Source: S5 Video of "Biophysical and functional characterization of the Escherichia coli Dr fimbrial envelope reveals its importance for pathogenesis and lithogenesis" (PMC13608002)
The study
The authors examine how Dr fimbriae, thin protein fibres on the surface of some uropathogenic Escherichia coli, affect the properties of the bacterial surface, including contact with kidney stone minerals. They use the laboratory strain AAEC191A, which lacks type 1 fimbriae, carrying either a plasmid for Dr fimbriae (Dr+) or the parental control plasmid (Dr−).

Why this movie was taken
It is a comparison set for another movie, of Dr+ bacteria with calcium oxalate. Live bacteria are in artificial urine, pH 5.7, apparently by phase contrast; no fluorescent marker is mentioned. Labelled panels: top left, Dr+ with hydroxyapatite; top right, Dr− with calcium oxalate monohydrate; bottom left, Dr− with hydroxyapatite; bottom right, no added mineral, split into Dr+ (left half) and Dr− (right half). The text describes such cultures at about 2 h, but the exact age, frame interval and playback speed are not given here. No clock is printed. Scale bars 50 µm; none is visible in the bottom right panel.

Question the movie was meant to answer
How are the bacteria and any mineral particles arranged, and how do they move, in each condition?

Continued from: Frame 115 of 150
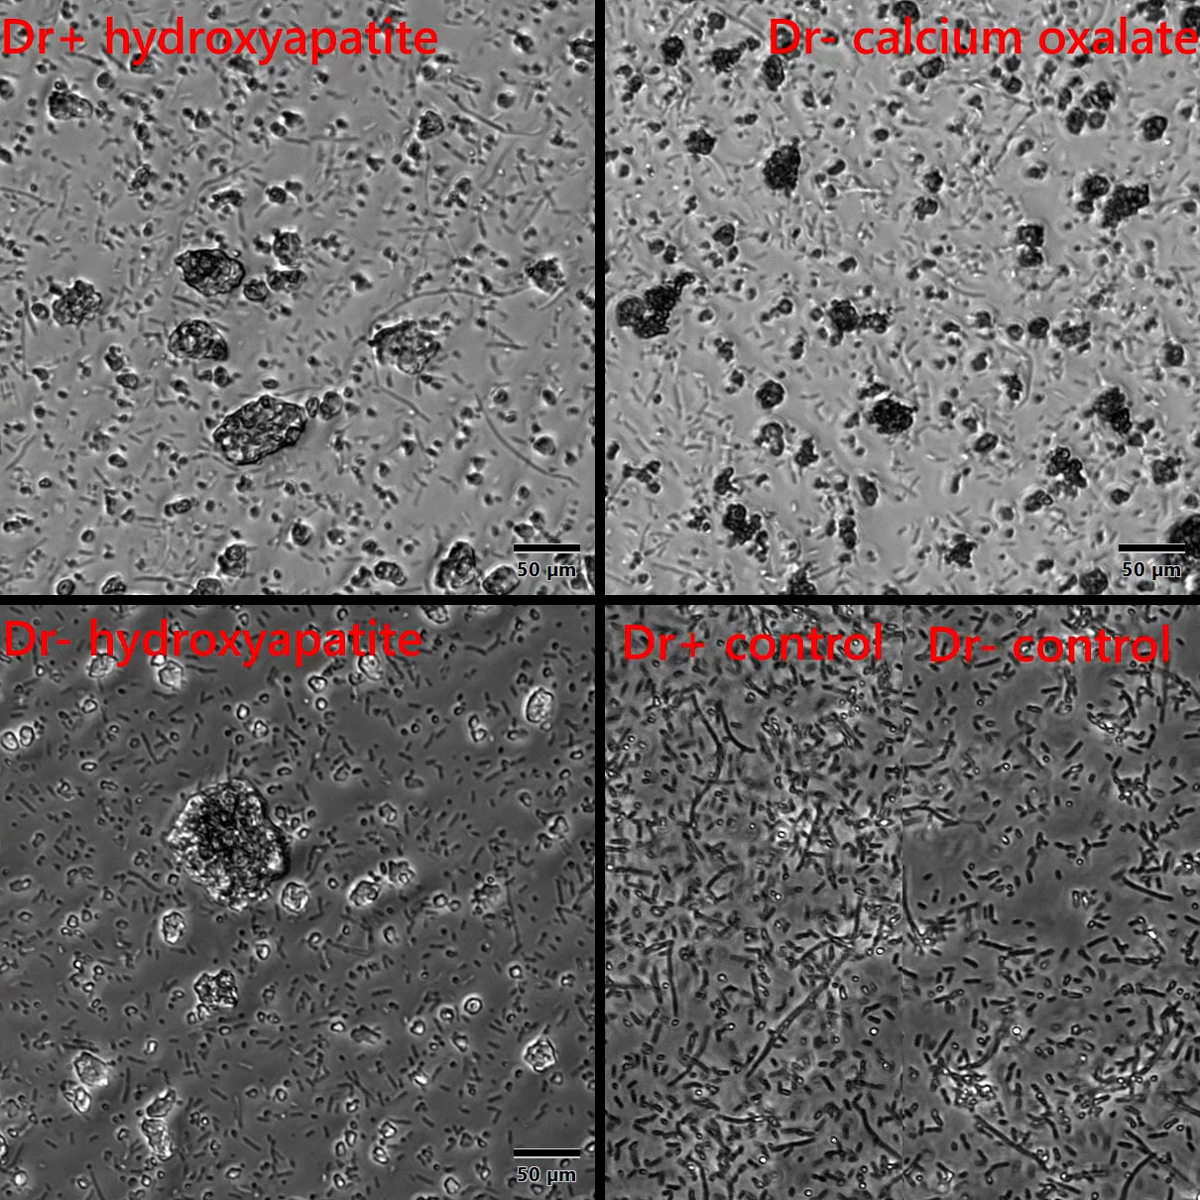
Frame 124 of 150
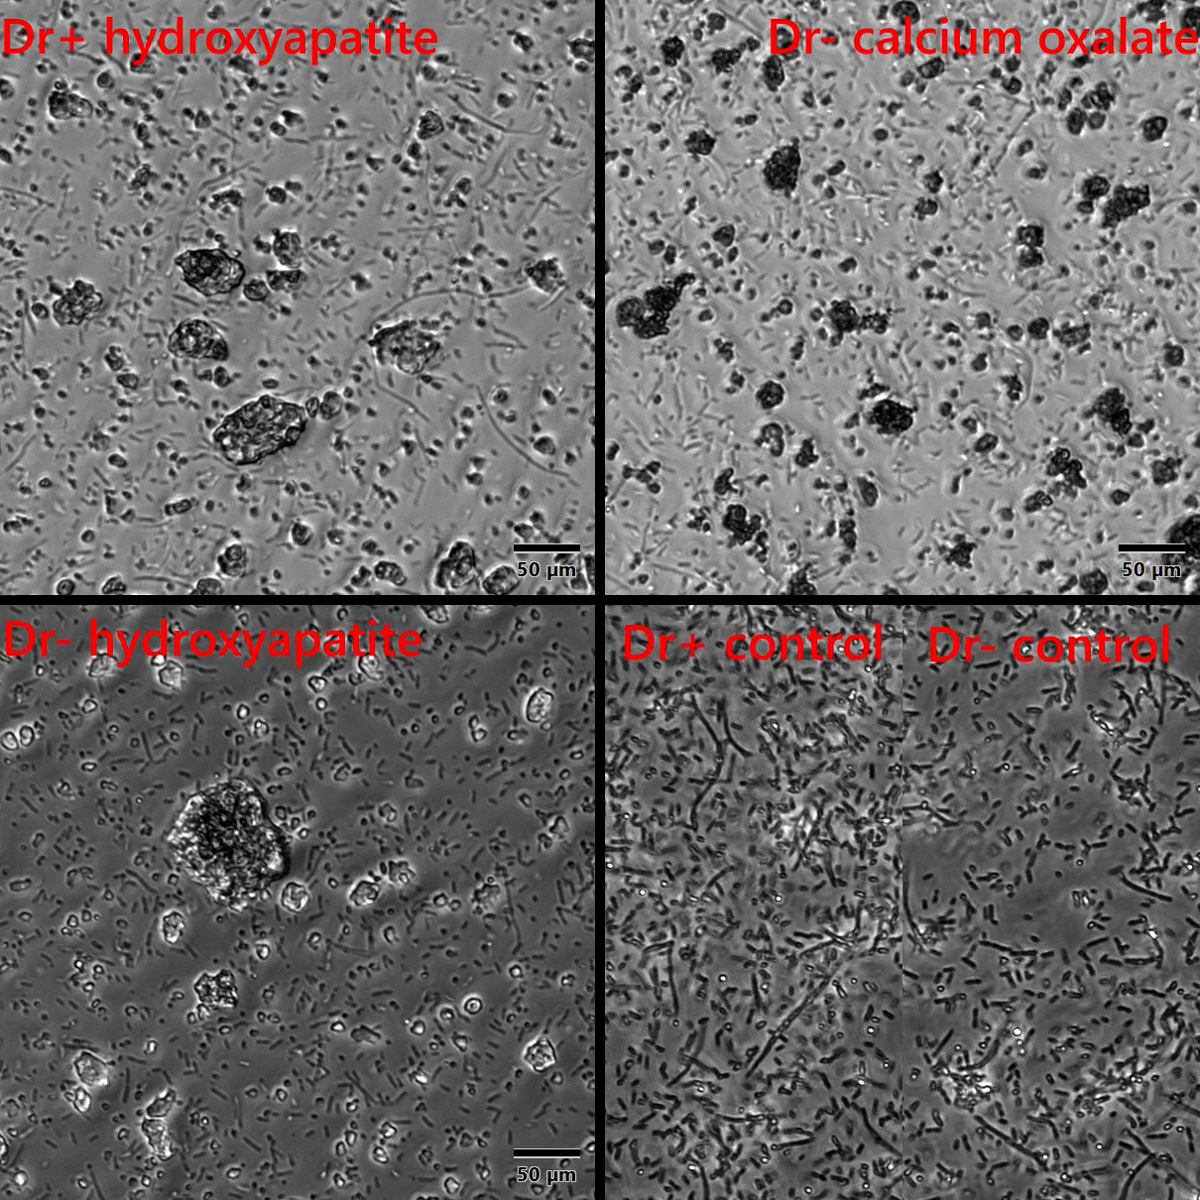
Without mineral, the Dr+ cells briefly restore an earlier arrangement rather than adding a new one. At the Y-shaped site, the two upper arms meet the stem in a clearer fork from about midway through this interval, and the fork is still there at the end. Arms have come and gone here before, so flexible cells tilting back into focus or crossing one another explain it better than a new, stable junction. The long diagonal thread keeps its line and shows no convincing return of the hook, which slightly favours a passing neighbour at its tip. The short-rod patch also stays at its usual site, with individual cells still turning within and around it.

In the Dr− control, the compact knot and lower cluster stay put while rods around the open area shift locally. Durable loose grouping therefore still does not depend on Dr fimbriae. Neither strain visibly builds up on hydroxyapatite, nor do Dr− cells on calcium oxalate.

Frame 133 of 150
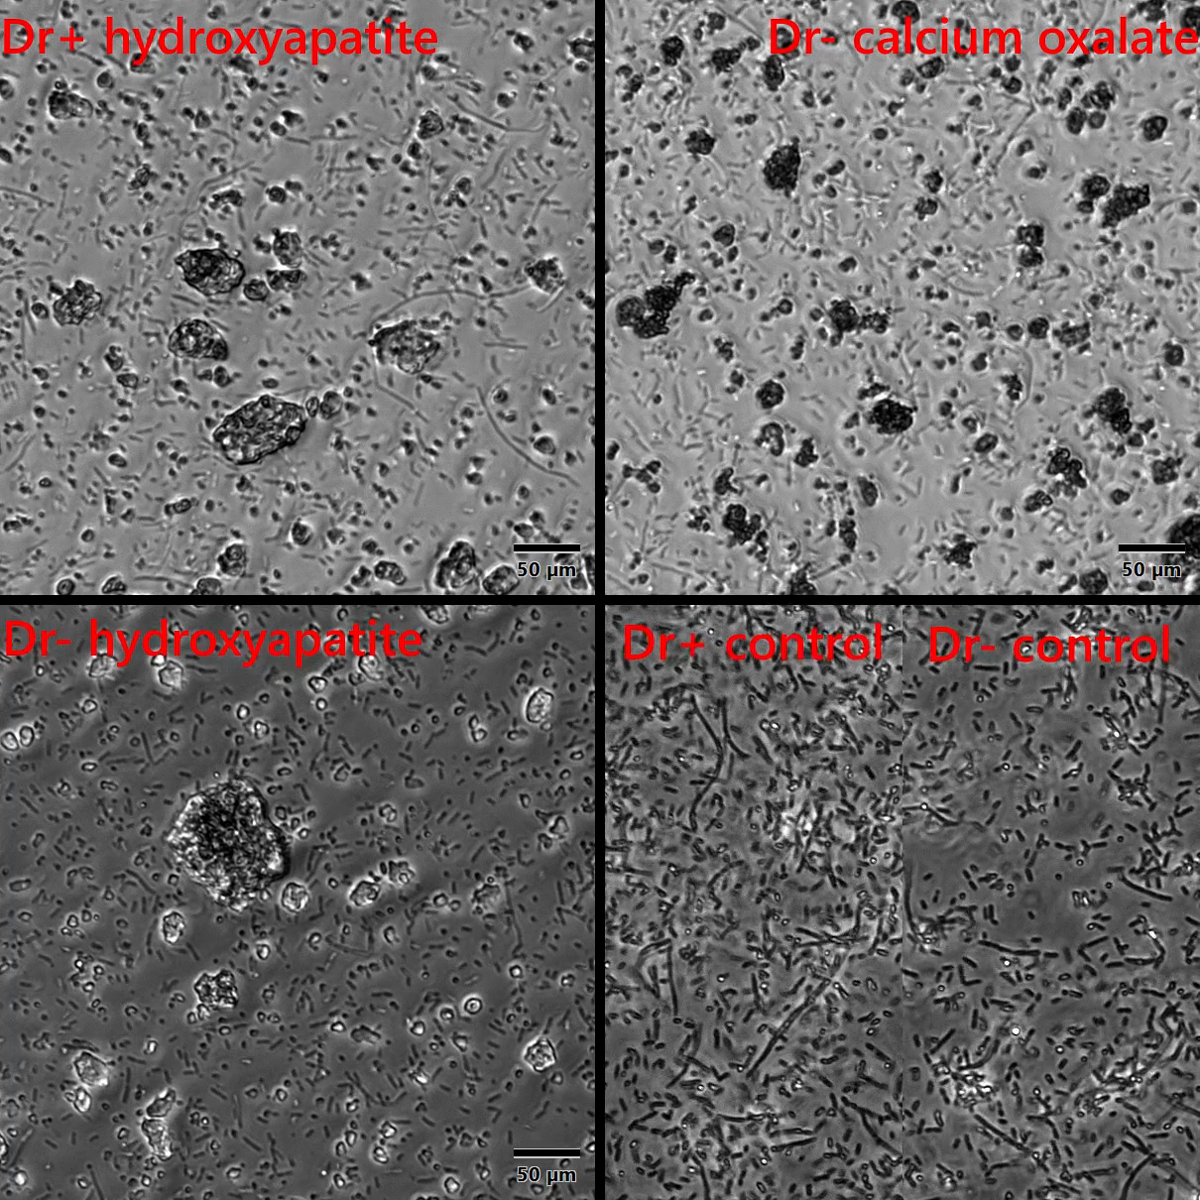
The mineral-free Dr+ cells keep flexing and exchanging neighbours without locking into a fixed network. At the Y-shaped site the two threads stay crossed or touching at much the same height, and the main thread can be followed to its lower end throughout. The shorter thread's lower tip points freely away from the junction, which supports two separate, elongated cells in loose contact. The diagonal thread keeps its line, and the short-rod patch persists.

In the Dr− control, the upper group turns as a unit: a row of rods that sloped across the group becomes steeper, with its members still together. Cells that rotate together are probably joined, by adhesion or as an unseparated chain, more closely than cells merely lying near each other, and this happens without Dr fimbriae. The compact knot and lower cluster remain, and the long boundary cell stands further into the Dr− half at its upper end while its lower end stays put. Neither strain visibly builds up on hydroxyapatite, nor do Dr− cells on calcium oxalate.

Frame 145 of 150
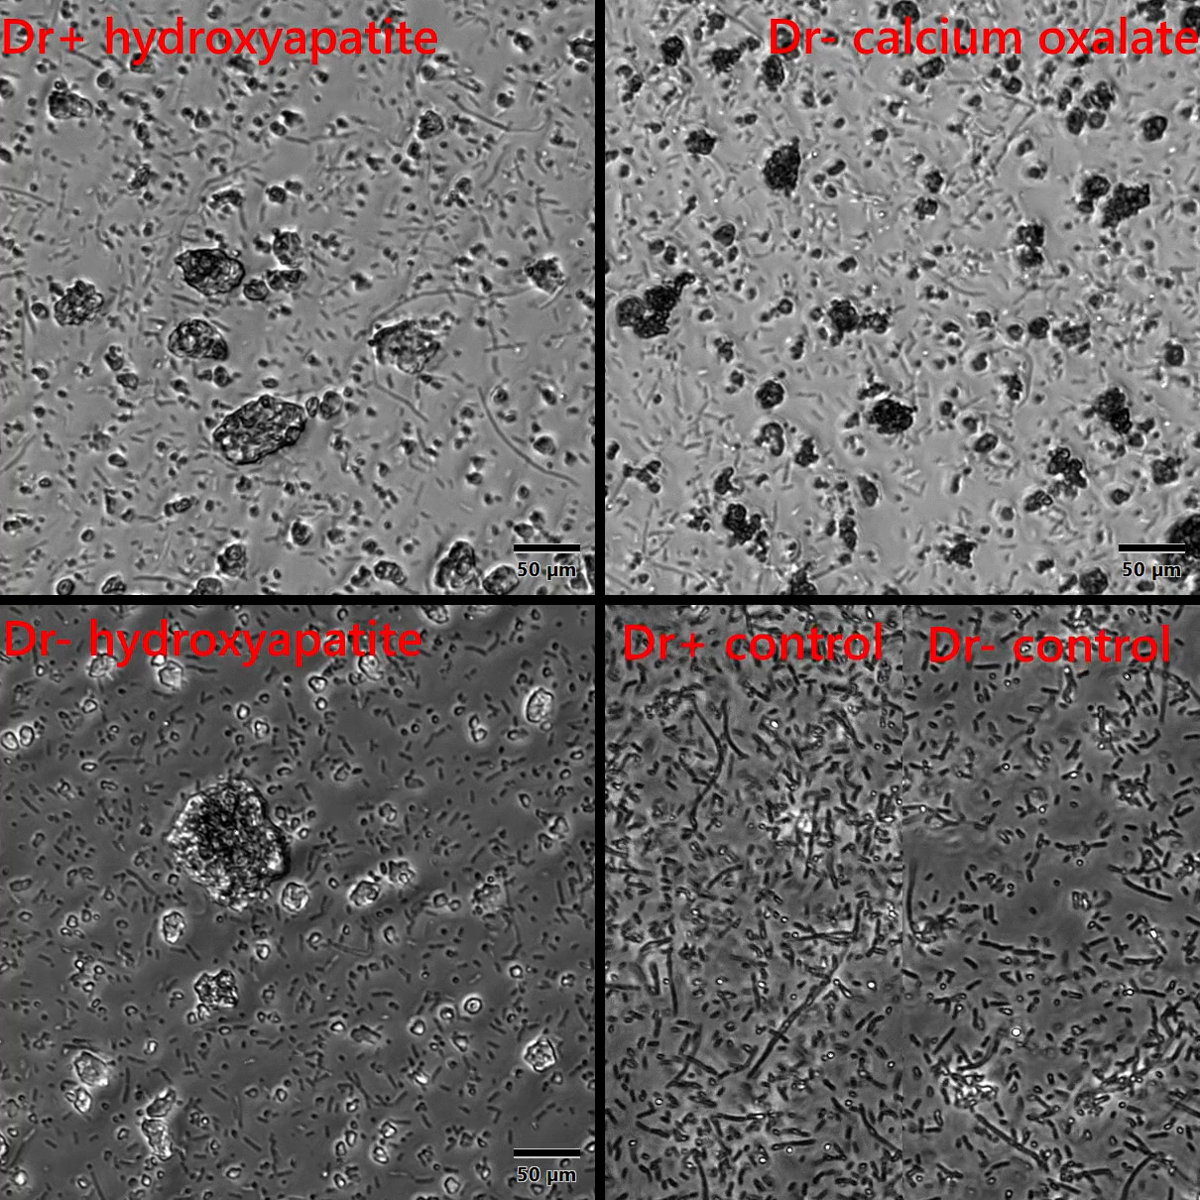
The mineral-free Dr+ cells add a passing contact rather than a new structure. At the Y-shaped site the main thread and its shorter companion keep their fork, and the lower stem stays continuous, while a bent neighbour from one side comes up against the stem below the fork by the end. Chance meeting or light contact explains this better than growth. The lower part of the long diagonal thread stands out more sharply along the same line, so it probably lies flatter in focus or has fewer rods over it.

In the Dr− control, the row of rods in the upper group goes on turning until it stands almost upright, still in one piece, which again suggests that these cells are held to one another. The Dr− compact knot and lower cluster also stay together, and the Dr+ short-rod patch persists while its cells shift, so grouping still appears in both strains. Hydroxyapatite with either strain, and calcium oxalate with Dr− cells, keep their layout without visible bacterial build-up, although sparse attachment remains possible.

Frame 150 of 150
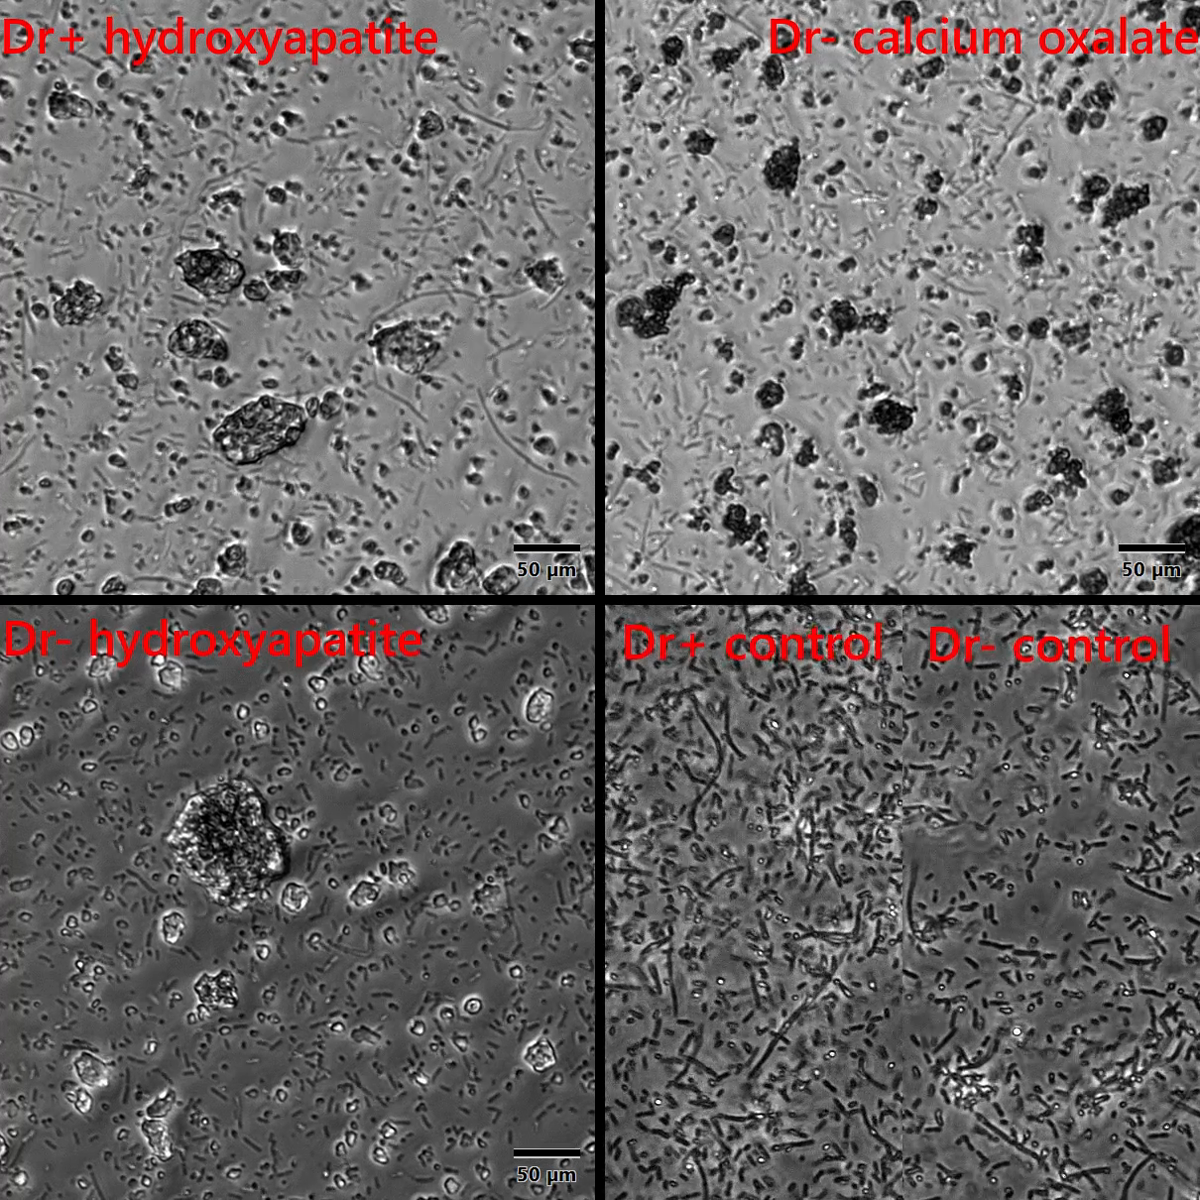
The mineral-free Dr+ cells end the movie as they began, as short rods changing places around a few slow, elongated bodies. At the Y-shaped site the shorter thread still lies beside the main one with its lower end free, a separate cell rather than a branch. The long diagonal thread keeps its line while rods turn around it, and the short-rod patch persists. In the Dr− control, the compact knot and lower cluster stay in place, the long boundary cell remains held at its lower end, and over the whole movie many single rods have kept their places too.

Hydroxyapatite with either strain, and calcium oxalate with Dr− cells, end without visible bacterial build-up. Over this recording, then, neither Dr fimbriae with hydroxyapatite nor calcium oxalate without Dr fimbriae visibly drives mass gathering on particles. A few cells may still be held: one long Dr− thread has kept one end at the same calcium oxalate clump from the first frame to the last. Sparse attachment, or binding completed before filming, remains possible, and Dr+ cells with calcium oxalate are not shown here. Brownian jostling remains the simplest explanation for the motion, but weak swimming is not excluded.

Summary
Live *E. coli* in acidic artificial urine meet mineral mainly by drifting and jostling into it, and stay only if surface charge, hydrophobicity or fibres hold them. Dr fimbriae could add such contacts but are too fine to see here. From frame 1 to 150 (no clock; interval unknown), most cells of both strains remained dispersed short rods that shifted and turned locally. Brownian motion is the simplest explanation: tracked cells wander roughly as diffusing bodies do, though fast or rare swimmers could be missed. Hydroxyapatite and calcium oxalate particles kept their places and gained no visible bacterial coat.

Without mineral, Dr+ rods changed places around slow, elongated cells, whereas many Dr− rods wobbled but kept their places. In the Dr+ control, two threads at a Y-shaped site met, slid and gained and lost neighbouring rods, as separate overlapping cells would. A crowded short-rod patch persisted and became more marked near frame 106. In the Dr− control, a lower cluster and compact knots persisted from the start, and an upper group turned as a unit between frames 124 and 145. The Dr+ control consists of three separate stretches (frames 1–60, 61–63 and 64–150), so its jumps are breaks in the recording. In both control halves every third frame repeats the one before.

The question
Largely answered for these combinations. With Dr+ and hydroxyapatite, and with Dr− and either mineral, bacteria lay mostly between particles; rods shifted while particles stayed put (frames 1, 49, 106 and 150). In the companion movie, Dr+ cells stand out from calcium oxalate as a moving fringe: motion within about 4 µm of crystals is 1.4–1.6 times that in the fluid further off. Here the same ratio is only 1.0–1.1, so no comparable fringe forms, which fits a need for both Dr fimbriae and calcium oxalate. Sparse attachment and binding before filming cannot be excluded, because small grains resemble end-on cells. Without mineral, both strains formed dispersed populations with a few loose groups. Dr+ rods rearranged more than Dr− rods, but Dr− rods were very mobile with calcium oxalate and nearly still with hydroxyapatite. Differences in focal height, contact with glass or timing may therefore matter as much as strain, and speeds should not be compared.

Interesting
First, very long threads occur in both strains, so Dr fimbriae are not required. One beside Dr+ hydroxyapatite is roughly 130 µm long if continuous. They could be filaments from blocked division or chains of unseparated cells; uropathogenic *E. coli* released from bladder cells can grow by more than 100 µm before dividing (PMC9233674), but this laboratory strain was not in that setting. Membrane, DNA and FtsZ labels, compared in rich medium and urine, would distinguish these.

Second, loose clusters persist in both mineral-free cultures although type 1 fimbriae are absent, and one Dr− group rotated with its rods together. Another adhesin, such as antigen 43, released DNA or incomplete separation might hold them; mere settling would not explain joint rotation so well. Adhesion itself remains a guess. Adhesin deletion, DNase and gentle flow, with imaging through depth, would test it.

Third, some long threads seem held at one end. A Dr− thread keeps one end at the same calcium oxalate clump from frame 1 to 150, the long Dr+ thread spans two hydroxyapatite aggregates throughout, and a Dr− thread without mineral pivots about one end beside a small cluster (frames 64–150). Elongated cells may simply have more chances of contact, with or without Dr fimbriae. My confidence in true attachment is low to moderate; three-dimensional imaging under flow would test it.

